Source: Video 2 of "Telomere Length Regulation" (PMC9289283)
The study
A review of how telomere length is regulated in embryonic and adult mammalian cells. It includes some of the laboratory's own live imaging of telomeres in cultured mouse embryonic stem cells.

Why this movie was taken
To follow individual telomeres in a living cell. The cell expresses Venus-TRF1, a telomere-binding protein fused to a fluorescent protein (green). Each green spot marks telomeric DNA; spot brightness is used as a guide to telomere length, faint for short and bright for long. No other structure is labelled. Single panel, scale bar 5 µm. No clock is printed. For the related figure, cells were imaged for 10 minutes with spot positions recorded every 10 s; whether this file has the same timing is not stated. The file has 200 frames, about 53 distinct.

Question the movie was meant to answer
How do individual telomeres move over time, and is there any relation between a spot's movement and its brightness?

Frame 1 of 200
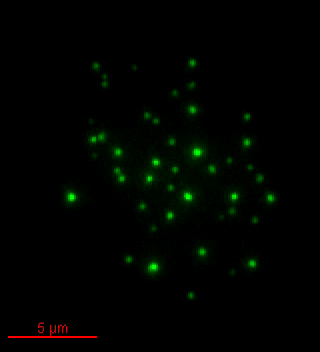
The system is the set of chromosome ends in what is probably one living mouse embryonic stem cell nucleus. Each end carries TTAGGG repeats bound by shelterin, the protein complex that stops it being treated as a DNA break. TRF1, a shelterin subunit, binds the double-stranded repeats directly as a dimer, so a longer tract can hold more Venus-TRF1 and shine brighter. Telomeres are tethered to their chromosomes. In human cancer cells their motion varies widely within one nucleus, is partly energy-dependent and is greater on average for shorter telomeres (PMC2585561). The experiment asks whether that link holds here.

At this moment about 45 Venus-TRF1 foci lie scattered over about 11 by 13 µm, a plausible size for one nucleus. They form no compact plate or paired sets, which suggests interphase, though no DNA marker confirms it. A diploid mouse cell has 40 chromosomes and 80 ends before replication, so some ends probably share a focus, lie out of focus or are too dim to detect. The foci range from barely visible to intense, consistent with very unequal telomere lengths within one cell; the brightest are saturated, so the longest ends cannot be ranked among themselves. The brightest could instead be clustered ends, and the close pairs may be neighbouring telomeres or replicated sisters. Mobility cannot be judged yet.

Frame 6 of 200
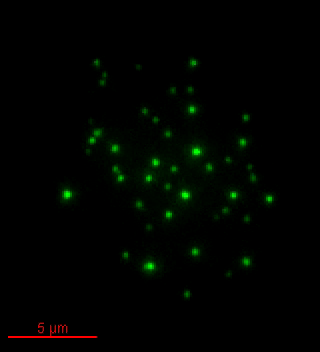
The telomeres have moved by short steps, partly together and partly on their own, as expected for chromosome ends tethered to chromatin inside a nucleus that is itself shifting. Most foci can be matched to their earlier positions, with displacements from almost nothing to about 0.5 µm. Many lower foci shift left by 0.2–0.4 µm, those on the left flank move upward and some at the top drift slightly right. This pattern suggests about 1° of clockwise nuclear rotation plus drift, though deformation could contribute.

Neighbours also differ: one dim telomere on the lower right moves about 0.35 µm while the bright one beside it barely shifts. The two probably lie at different depths of a slightly tilting nucleus, so this contrast alone does not show independent motion. A dim upper-central telomere that rises about 0.45 µm exceeds what turning or tilt would give and is a better sign of local chromatin motion. The largest steps include dim foci, yet other dim foci hardly move and some bright ones travel 0.2–0.4 µm. Length-dependent mobility therefore cannot be inferred until the shared motion is subtracted.

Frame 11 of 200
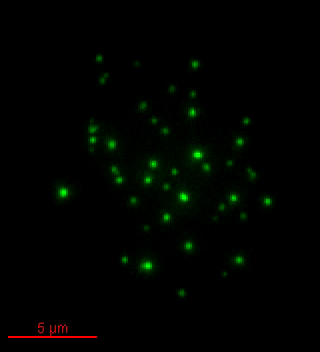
The nucleus appears to keep turning slowly, carrying its telomeres as a tethered set. Several left-flank telomeres rise, many on the right sink, and the lowest shift left, continuing the clockwise pattern by roughly another 1°.

In-plane rotation does not explain everything. In the centre and on the right, several telomeres sink about 0.2 µm, while others among them move left or up and left, one by about 0.5 µm. Neighbours dividing into two shared directions hint that the nucleus is also tilting, so ends at different depths shift oppositely in projection. Local chromatin flow could do the same, and without depth information the two cannot be separated.

A dim pair at the right edge closes from about 0.65 to 0.3 µm but stays resolved, so there is no evidence of fusion or clustering. The brightest telomeres move only 0.1–0.25 µm, but some dim ones move as little, and the 0.5 µm step belongs to a moderately bright one. Length still does not clearly predict mobility.

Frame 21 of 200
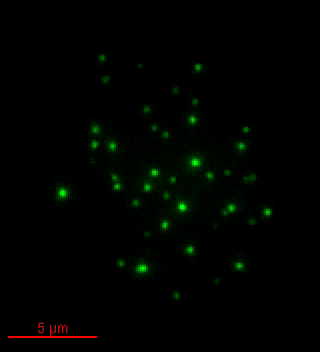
The nucleus keeps turning clockwise, by roughly 1.5°, while drifting downward. Upper telomeres move right, the lowest move left, and most central and right-side ones sink 0.3–0.6 µm while the far-left one holds still. Neighbours still part, now in how far they sink: the two brightest central foci fall about 0.5 µm, whereas several dim and moderately bright ones among them fall only 0.1–0.2 µm and slip right. Continued tilting of ends at different depths would do this.

Against this shared motion, two dim telomeres stand out. One on the lower right moves outward and one on the left flank sinks away from its neighbours, each by about 0.5 µm more than turning, drift or tilt predicts, so they probably move with their local chromatin. The brightest deviate by about 0.2 µm or less. This hints that short ends may roam further, but many dim ones follow the nucleus, and depth is unknown.

The dim right-edge pair blurs together, then resolves again, so that contact was transient or only projected. An upper-left pair near the top has merged into one focus. The bright lower focus briefly shows a shoulder, suggesting two ends close together rather than one long telomere.

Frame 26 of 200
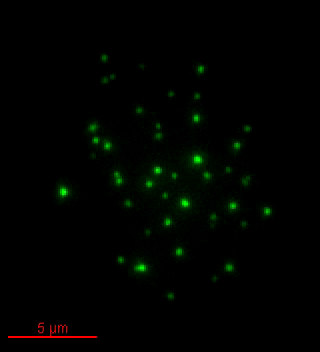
The nucleus appears to roll about an axis lying roughly in the image plane, because its telomeres now divide clearly into two interleaved groups. In one recorded step, one group moves right and up by about 0.2–0.3 µm, including the two brightest central foci, while the other slides left by about 0.3–0.7 µm. Ends nearer the top and bottom of a tilting nucleus would shift oppositely like this. The leftward group includes the telomeres that lagged behind the sinking centre in the last interval, which strengthens the tilting idea, although opposing chromatin flows remain possible without depth data.

The leftward group mixes dim telomeres with moderately bright ones, and one of those moves about 0.6 µm, so depth may explain large steps better than length does. A dim telomere on the right leaves its brighter neighbour by about 0.7 µm, suggesting they only overlapped in projection.

The merged upper-left pair near the top reopens to about 0.45 µm, ruling out stable fusion. The bright lower focus stretches sideways again, supporting two or more ends lying close together.

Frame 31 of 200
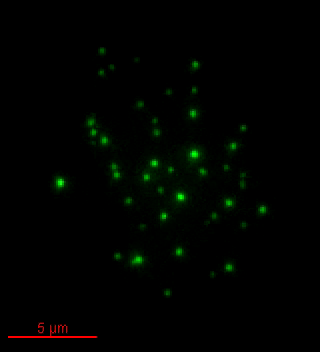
The nucleus, or the whole cell, mainly shifts as a unit now, carrying most telomeres up and left by about 0.2–0.5 µm. The left-flank and central telomeres rise 0.3–0.5 µm while those at the far right hardly rise, which fits about 1° of continued clockwise turning. However, the top and bottom move left by similar amounts, so turning alone is not enough.

The two groups of the last note have not dissolved. Several telomeres that slid left then now lag, and two moderately bright lower ones and some dim ones stay almost fixed while close neighbours move up and left by about 0.3–0.4 µm. The same ends behaving alike in successive steps points to a shared depth and a nucleus that is still tilting, rather than to separate local tethers. A dim left-flank telomere instead rises about 0.7 µm, outrunning its neighbours. Departures in both brightness classes still give no clear length rule.

The dim right-edge pair separates to about 0.5 µm, again arguing against fusion. The bright lower focus changes from sideways to oblique elongation, as expected if closely spaced ends shift relative to each other.

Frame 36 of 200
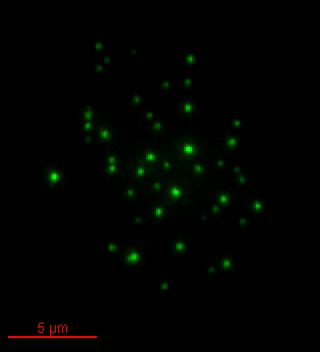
The nucleus, or the cell carrying it, keeps shifting as a unit, because essentially every telomere rises by about 0.2–0.5 µm and most also move left by 0.1–0.4 µm. Top and bottom telomeres travel left together and the left flank outruns the right only slightly, so little in-plane turning remains; stage drift could give the same uniform shift.

Against this shared motion, several telomeres in different places rise without moving left. They include dim, moderate and moderately bright ones, each departing from the common path by roughly 0.25–0.35 µm. Most of them slid left together two intervals ago, so the roll is probably reversing and carrying ends at their depth back to the right; local chromatin motion would have no reason to pick the same set. The brightest telomeres deviate by only 0.1–0.15 µm, but those central ones share a depth, so this need not reflect length.

A dim lower-right telomere approaches its brighter neighbour from about 1.1 to 0.7 µm without touching it. The right-edge pair stays resolved at about 0.6 µm, and the bright lower focus stays elongated, consistent with closely spaced ends.

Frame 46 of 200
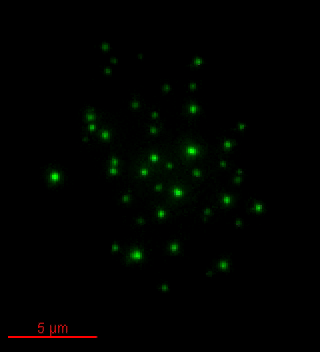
The nucleus rolls again while turning clockwise by about 1°. Its telomeres divide once more into two intermixed groups: most, including the two brightest central foci, move right by 0.1–0.4 µm, while about a dozen move left by up to 0.5 µm. The leftward group moves mostly first and the rightward group afterward. It contains largely the same telomeres that slid left at frame 26, as expected for ends in one depth layer of a tilting nucleus, although opposing chromatin flows remain possible.

A dim lower-right telomere separates from its brighter neighbour from about 0.7 to 1.25 µm, and the dim right-edge pair also moves in opposite directions. Their renewed closeness to or distance from other ends therefore probably reflects projection, not binding.

The brightest telomeres shift only 0.1–0.2 µm, but many dim ones match them. Since leftward movers are both dim and moderately bright, depth still explains large steps better than length does.

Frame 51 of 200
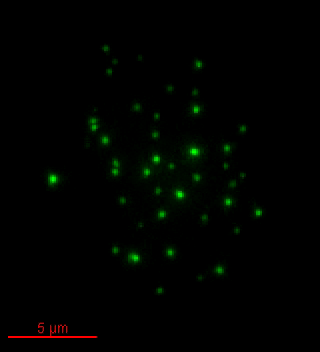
The nucleus appears to turn clockwise again by roughly 1–2° while drifting downward and rolling. Nearly all of the movement falls in one recorded step. Most upper telomeres shift right by 0.1–0.2 µm and the lowest move left by up to 0.5 µm.

Turning and drift leave a split among neighbours. One group, including the two brightest central foci, moves right and barely sinks, while interspersed telomeres sink 0.2–0.35 µm. This keeps depth-dependent roll plausible, though local chromatin flow could contribute.

Relative motion again rearranges close neighbours. The dim right-edge pair parts from about 0.45 to 0.75 µm, while two left-flank telomeres close from about 0.6 to 0.4 µm but stay resolved. A dim pair inside the right flank now appears as one focus, from overlap or because one member has faded; binding is not shown.

The brightest telomeres move about 0.15–0.2 µm and one dim telomere about 0.6 µm, but several dim ones move only 0.1 µm. Brightness still does not predict mobility reliably.

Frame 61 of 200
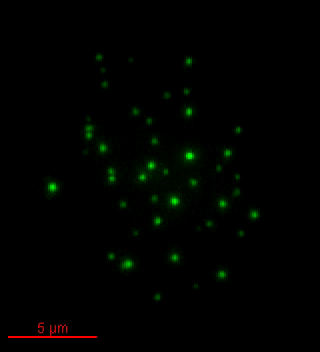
The nucleus has reversed its slow turn: its telomeres now rotate counterclockwise by roughly 2° while drifting down and left. Left-flank telomeres sink about 0.4–0.5 µm but far-right ones only about 0.1 µm, and the top moves left more than the bottom. The second of the two recorded steps is generally larger. Reversal suggests a nucleus rocking in place, probably pushed by the cytoskeleton, rather than steadily spinning, although cell or stage movement could contribute.

Intermixed telomeres again divide, with most moving left while several dim and moderately bright ones low and right move right by 0.15–0.3 µm. The two brightest central foci now join the leftward group, as expected if the roll has also reversed.

A dim lower-right focus resolves into two about 0.6 µm apart, and the close left-flank pair nearly merges then reopens, favouring transient overlap over binding. The brightest telomeres move 0.35–0.5 µm, whereas dim ones range from 0.2 to 0.8 µm, so nuclear motion still hides any length effect.

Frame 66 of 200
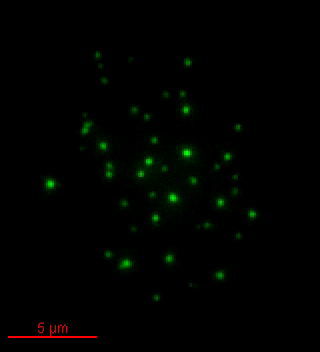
The nucleus appears to reverse its turn again, now rotating slightly clockwise by about 1° while drifting up and left, which supports rocking over steady spinning. Left-flank telomeres rise about 0.1–0.3 µm while far-right ones hardly rise or sink slightly, and the lower telomeres move left somewhat more than the upper ones. Cell or stage movement could add to the drift.

Three telomeres depart from this shared path by about 0.2 µm: a moderately bright one on the right flank sinks among neighbours that do not, a moderately bright lower one slides about 0.3 µm left, and a dim upper one moves down and left toward a brighter neighbour. They are scattered rather than forming two clear groups, so local chromatin motion fits at least as well as roll. The brightest telomeres move about 0.2 µm and dim ones 0.05–0.35 µm, so brightness still does not predict mobility.

The dim lower-right pair closes from about 0.65 to 0.5 µm but stays resolved, showing no fusion.

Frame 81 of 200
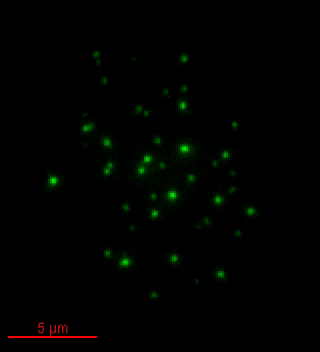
The nucleus rises while swinging about 1° clockwise and then back, ending near its earlier angle. Left and right flanks rise about equally, by 0.1–0.25 µm. In the last recorded step most telomeres slip left by about 0.1 µm, but the far-left one and several scattered dim and moderately bright ones move right by 0.1–0.3 µm. Most of these rightward movers have parted from their neighbours in earlier rolls, so a slight roll explains them best. The outermost ends come about 0.25 µm closer, but other left-flank telomeres move left, so the nucleus is not shown to be squeezed.

Two dim telomeres left of centre sink 0.1–0.2 µm while a brighter neighbour rises 0.25 µm. Uniform drift cannot produce this; a difference in depth probably contributes, although one of the dim ends sinks more than roll would predict.

A dim upper-central pair closes from about 0.8 to 0.5 µm, and the left-flank pair blurs while swivelling from oblique to sideways, so its ends move relative to each other. The bright lower focus becomes rounder, probably through overlap. The brightest telomeres move 0.15–0.3 µm and dim ones 0–0.35 µm, so no length rule emerges.

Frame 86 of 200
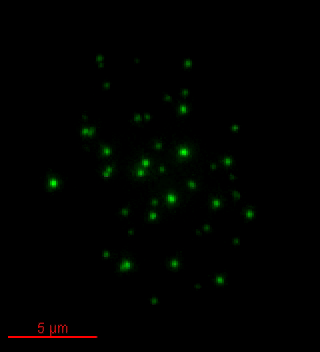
The nucleus now sinks almost as a unit, reversing its recent rise, all in a single recorded step. Essentially every telomere descends, by about 0.05–0.5 µm. Upper telomeres also move right by 0.1–0.2 µm while central and lower ones barely shift sideways, consistent with a clockwise turn of under 1°. Rocking of the nucleus or stage drift could produce the shared descent.

Drift alone cannot explain neighbours sinking unequally: most, including the two brightest central foci, fall about 0.2 µm, but interspersed telomeres fall 0.35–0.5 µm. Those falling further are mostly the ones that moved together in earlier rolls, so a slight tilt is the likeliest cause, with local chromatin motion possibly adding to it. They include a moderately bright left-flank telomere (0.5 µm) and dim ones, while other dim ends fall least, so brightness still does not set step size.

The bright lower focus regains a shoulder, again supporting closely spaced ends rather than one long telomere. The dim upper-central pair swivels to lie side by side and stays resolved.

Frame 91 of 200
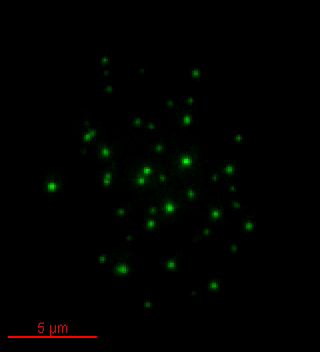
The nucleus makes one of its clearest clockwise turns so far, about 2.5°, while its downward drift continues. Upper telomeres move right by up to 0.45 µm and the lowest move left by about 0.35 µm, while right-flank ones sink about 0.6 µm and the far-left one under 0.2 µm. Because both axes give a similar angle, near-rigid rotation fits better than stage drift alone. The cytoskeleton probably supplies the torque.

Rotation does not explain about eight scattered telomeres, which sink roughly 0.3–0.4 µm less than their neighbours. Several of them led the descent in the last interval, as expected if the slight tilt now reverses, although local chromatin motion may add to it. They include dim and moderately bright ends.

This differential motion opens the dim upper-central pair from about 0.55 to 0.8 µm and swivels the left-flank pair, whereas the two bright central foci move together, each by about 0.5 µm. Those bright telomeres outpace some dim neighbours, so step size still reflects position in the nucleus more than apparent length.

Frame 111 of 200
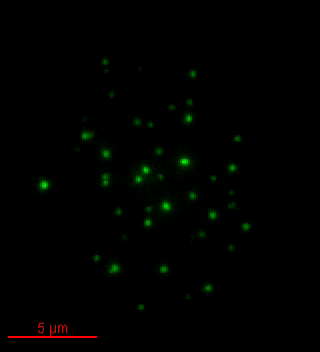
The nucleus turns clockwise and then partly turns back, but its telomeres do not all return, so rigid rocking is not the whole story. At first the right flank sinks about 0.25 µm, then the far-left telomere rises about 0.2 µm and the lower ones slide left by about 0.3 µm. Later the right flank rises again and the far-left telomere sinks slightly, yet the lower telomeres stay 0.3–0.45 µm left while the top barely shifts. Roll or nuclear deformation, probably cytoskeletal, could leave this residue.

The bright far-left telomere and a dim one on the left flank end 0.35–0.45 µm further out while ends just inside them barely move, suggesting local bulging or chromatin flow.

The left-flank pair swivels sideways and blurs together, which projection explains without binding. The two brightest central telomeres move only 0.1–0.25 µm, but the bright far-left and lower ones move about 0.45 µm. That weakens the hint that long ends wander less.

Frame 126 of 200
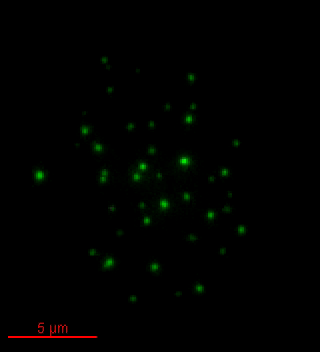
The nucleus keeps turning clockwise, by roughly 2.5°, and rolls again: left-flank telomeres rise 0.2–0.6 µm, right-flank ones sink 0.1–0.3 µm and the lowest move left by about 0.5 µm. The right flank sinks early. In the last recorded step nearly all telomeres rise together, so drift of the nucleus, cell or stage adds to the turn.

Interleaved neighbours part once more: one group slides left by 0.35–0.45 µm while the two brightest central foci and several dim ones barely shift. Depth-dependent roll probably explains this, though chromatin flow could too. The relative motion also accounts for two overlaps. The right member of the left-flank pair and a moderately dim lower-right telomere each travel with the leftward group onto a slower partner, leaving single foci without any need for binding.

The bright far-left telomere moves about 0.6 µm and the brightest central ones 0.15 µm or less, so nuclear position again governs displacement more than apparent length.

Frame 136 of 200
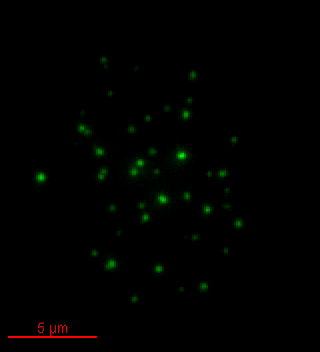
The nucleus rocks back counterclockwise by about 1° while its roll also appears to reverse. Most of the turn comes in the second of the two recorded steps: the lowest telomeres move right by up to 0.25 µm, many right-flank ones rise 0.2–0.35 µm and the far-left one sinks slightly.

The intermixed telomeres part again, with roles exchanged. The two brightest central foci and the bright pair near them shift left first, then rise, while several neighbours stay put or sink by up to 0.2 µm. An opposite tilt of ends at different depths explains this most simply, though local chromatin flow remains possible.

The left-flank pair reopens to about 0.4 µm and the lower-right focus reveals a very faint partner, supporting overlap rather than binding.

The brightest central telomeres now travel about 0.3 µm and the far-left one only 0.15 µm, reversing their previous ranking. The same ends can thus be fast or slow, as expected if nuclear motion, not length, sets these steps.

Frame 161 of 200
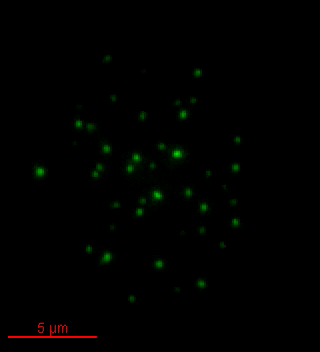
The nucleus appears to make its strongest roll yet, because intermixed telomeres separate into two streams across almost its whole area. All drift right at first, one group much further. Most then move back left, leaving the two brightest central foci 0.25–0.4 µm up and left of their start, while the first group keeps its rightward gain, ending up to 0.8–0.9 µm away. That group is largely the one that slid left at frame 26, so the nucleus now rolls the opposite way. Chromatin flow would have to push the same scattered ends together each time, so depth-dependent tilt explains this better. A small clockwise turn, about 1.5°, is superimposed.

The relative motion roughly doubles the spacing of a right-flank pair, from 0.75 to 1.55 µm, and opens the left-flank pair to 0.7 µm. A dim upper-central telomere travels about 0.9 µm and blurs into a neighbour. It goes roughly 0.6 µm further than roll predicts, so it also moves within the nucleus.

The longest travellers are dim or moderately bright, but other dim ends keep pace with the bright ones, so depth explains most of the difference and local motion of particular dim ends the rest.

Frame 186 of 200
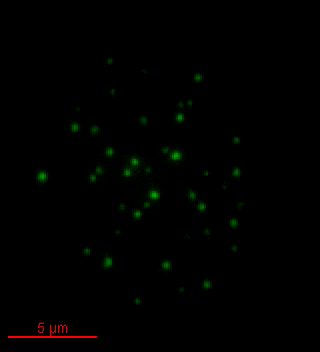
The nucleus keeps rolling in the same direction while beginning to turn back counterclockwise by about 1°. Intermixed telomeres still separate: one stream ends 0.2–0.4 µm to the right, with one dim lower-right telomere 0.7 µm away, while the brightest central foci and several dim ones end 0.1–0.25 µm to the left. A brief leftward excursion shared by nearly all, then reversed, is superimposed. Left-flank telomeres later sink about 0.2–0.25 µm while many right-flank ones hold their height, which produces the turn.

Differential motion reopens the upper-central overlap from the last note into two foci before they blend again, supporting overlap over binding. The left-flank pair widens from 0.7 to 1.1 µm, whereas a right-of-centre pair closes from 1.2 to 0.8 µm.

A dim upper-left telomere rises about 0.35 µm while its neighbours sink. Turn and roll together do not account for this, so it probably moves with its local chromatin. Dim ends occur in both streams and some match the brightest in step size, so length remains a poor predictor of the raw steps.

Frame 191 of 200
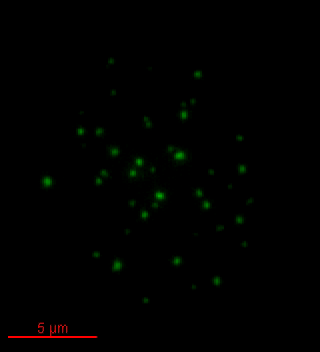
The nucleus makes one of its clearest counterclockwise turns, about 2–2.5°, while drifting right by roughly 0.3 µm. The lowest telomeres move right by 0.5–0.6 µm and the highest mostly hardly shift sideways, while the far-left telomere sinks about 0.3 µm and right-flank ones rise about 0.2 µm. Both axes give a similar angle, so near-rigid turning explains most of the motion. It extends the turn-back begun in the last interval, and probably reflects cytoskeletal forces, with cell or stage drift added.

A weaker split remains. Several dim telomeres outrun neighbours to the right by 0.15–0.4 µm, in the same direction as the earlier rightward stream, suggesting residual roll or local chromatin motion.

The upper-central overlap reopens into two foci about 0.35 µm apart, again arguing against stable binding. Bright lower telomeres travel about 0.55 µm but the brightest central ones only 0.2–0.3 µm, as rotation predicts. The residual leaders are mostly dim, yet other dim telomeres show no such lead, so a length effect remains unproven.

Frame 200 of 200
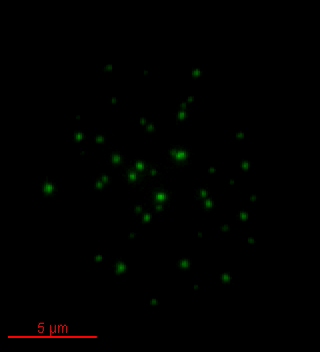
The nucleus turns counterclockwise by almost another 3°, all in one recorded step; the stillness that follows is only the same image held. Left-flank telomeres sink 0.2–0.45 µm, right-flank ones rise 0.1–0.25 µm, and several of the lowest move right by 0.4–0.5 µm while the top slips slightly left. Both axes give a similar direction of turn, so near-rigid turning, probably cytoskeletal, dominates; stage drift alone cannot produce it.

Rotation leaves a residue among the lower telomeres: one dim end lags its neighbours by about 0.35 µm, while dim and moderately bright ones lead to the right. Residual roll or local chromatin motion could do this. The upper-central pair opens further, from about 0.35 to 0.55 µm, whereas a dim telomere partly blends with the brightest central-right focus, probably by overlap at a different depth.

The brightest central telomeres barely move because they lie near the pivot. Across the movie, whole-nucleus motion hides length effects in the raw steps. Once the nucleus is treated as one body that turns, rolls and drifts, dim telomeres do wander further on their own than bright ones, which fits greater mobility of short ends.

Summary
Venus-TRF1 marks chromosome ends, which stay tethered to chromatin inside a nucleus that itself moves. No clock is printed, so frame numbers serve as times. The file holds 40 distinct images, one every five frames; at 10 s each they would span about 6.5 min, but that spacing is assumed. Foci fade to roughly half their starting brightness, probably by bleaching, yet keep their brightness order.

About 45 foci keep a recognisable arrangement throughout. The array turns clockwise by about 6° by frame 31, stands near 8° at frame 66, reaches about 14° at frame 126 and peaks at 15–16° near frames 166–176. It turns back to 8–9° by frame 196, mainly after frame 186. Small reversals and drift are superimposed, so this looks like rocking, probably driven by the cytoskeleton, although cell or stage movement may contribute.

Interleaved telomeres repeatedly part into two streams, notably at frames 26, 46 and, in the opposite direction, 161. Largely the same telomeres form the streams each time, and a single rigid body turning in three dimensions reproduces nearly all the motion, leaving about 0.1 µm per coordinate. Roll of ends at different depths is therefore well supported; opposing chromatin flows are unlikely. Several close pairs blur and reopen, favouring transient overlap over binding.

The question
Telomeres move in short, largely shared steps, with a median of about 0.17 µm and a maximum near 0.7 µm per image. In these raw steps brightness predicts little: from frame 1 to 200 a dim telomere at the bottom travels about 2.1 µm and the bright lower focus about 1.8 µm, whereas a dim one at the top moves only about 0.7 µm and the brightest central one about 1 µm. Position and depth in the nucleus dominate.

Once turning, roll and drift are subtracted, a relation appears. The dimmest third of foci wander about 0.24 µm over eight images and the brightest third about 0.13 µm (rank correlation about −0.55). It persists for well-separated foci and after allowing for position error in dim spots. If brightness reports length, shorter telomeres are more mobile here, as found in human cancer cells (PMC2585561). It is one cell, depth is inferred rather than recorded, and individual dim ends vary, so the link is moderate and its cause is not shown.

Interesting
1. A left-centre pair stays about 0.3–0.7 µm apart throughout, yet swivels by roughly 70°. Nuclear turn and roll account for about half of this, and the same analysis hints that its members lie about 1 µm apart in depth, so they need not be sisters. The left-flank pair instead opens from 0.4 to about 1.1 µm. The lasting pair may be ends sharing a chromocentre, since mouse chromosomes are telocentric. Confidence: moderate for persistence, low for cause. Test: 3D tracking with S-phase and centromere markers.

2. The bright lower focus looks compact at frame 1, where it is saturated, but has a shoulder at frames 31, 66, 126 and 200. It may be several ends, so brightness could overstate telomere length. Confidence: moderate. Test: super-resolution imaging, then telomere FISH with chromosome-specific probes on the same cell.

3. A few dim telomeres make excursions of about 0.5 µm that nuclear motion does not explain, for example near frames 21, 161 and 186. They may sit on looser or more active chromatin, or be less well capped. Confidence: moderate for the excursions, low for cause. Test: 3D tracking with ATP depletion and a damage marker at telomeres.

4. The nucleus turns, rolls and reverses. Actin, microtubule motors or the LINC complex could drive it. Confidence: high for turning and roll of the array, low for mechanism. Test: 3D imaging with lamin and fixed reference beads, plus cytoskeletal inhibitors.

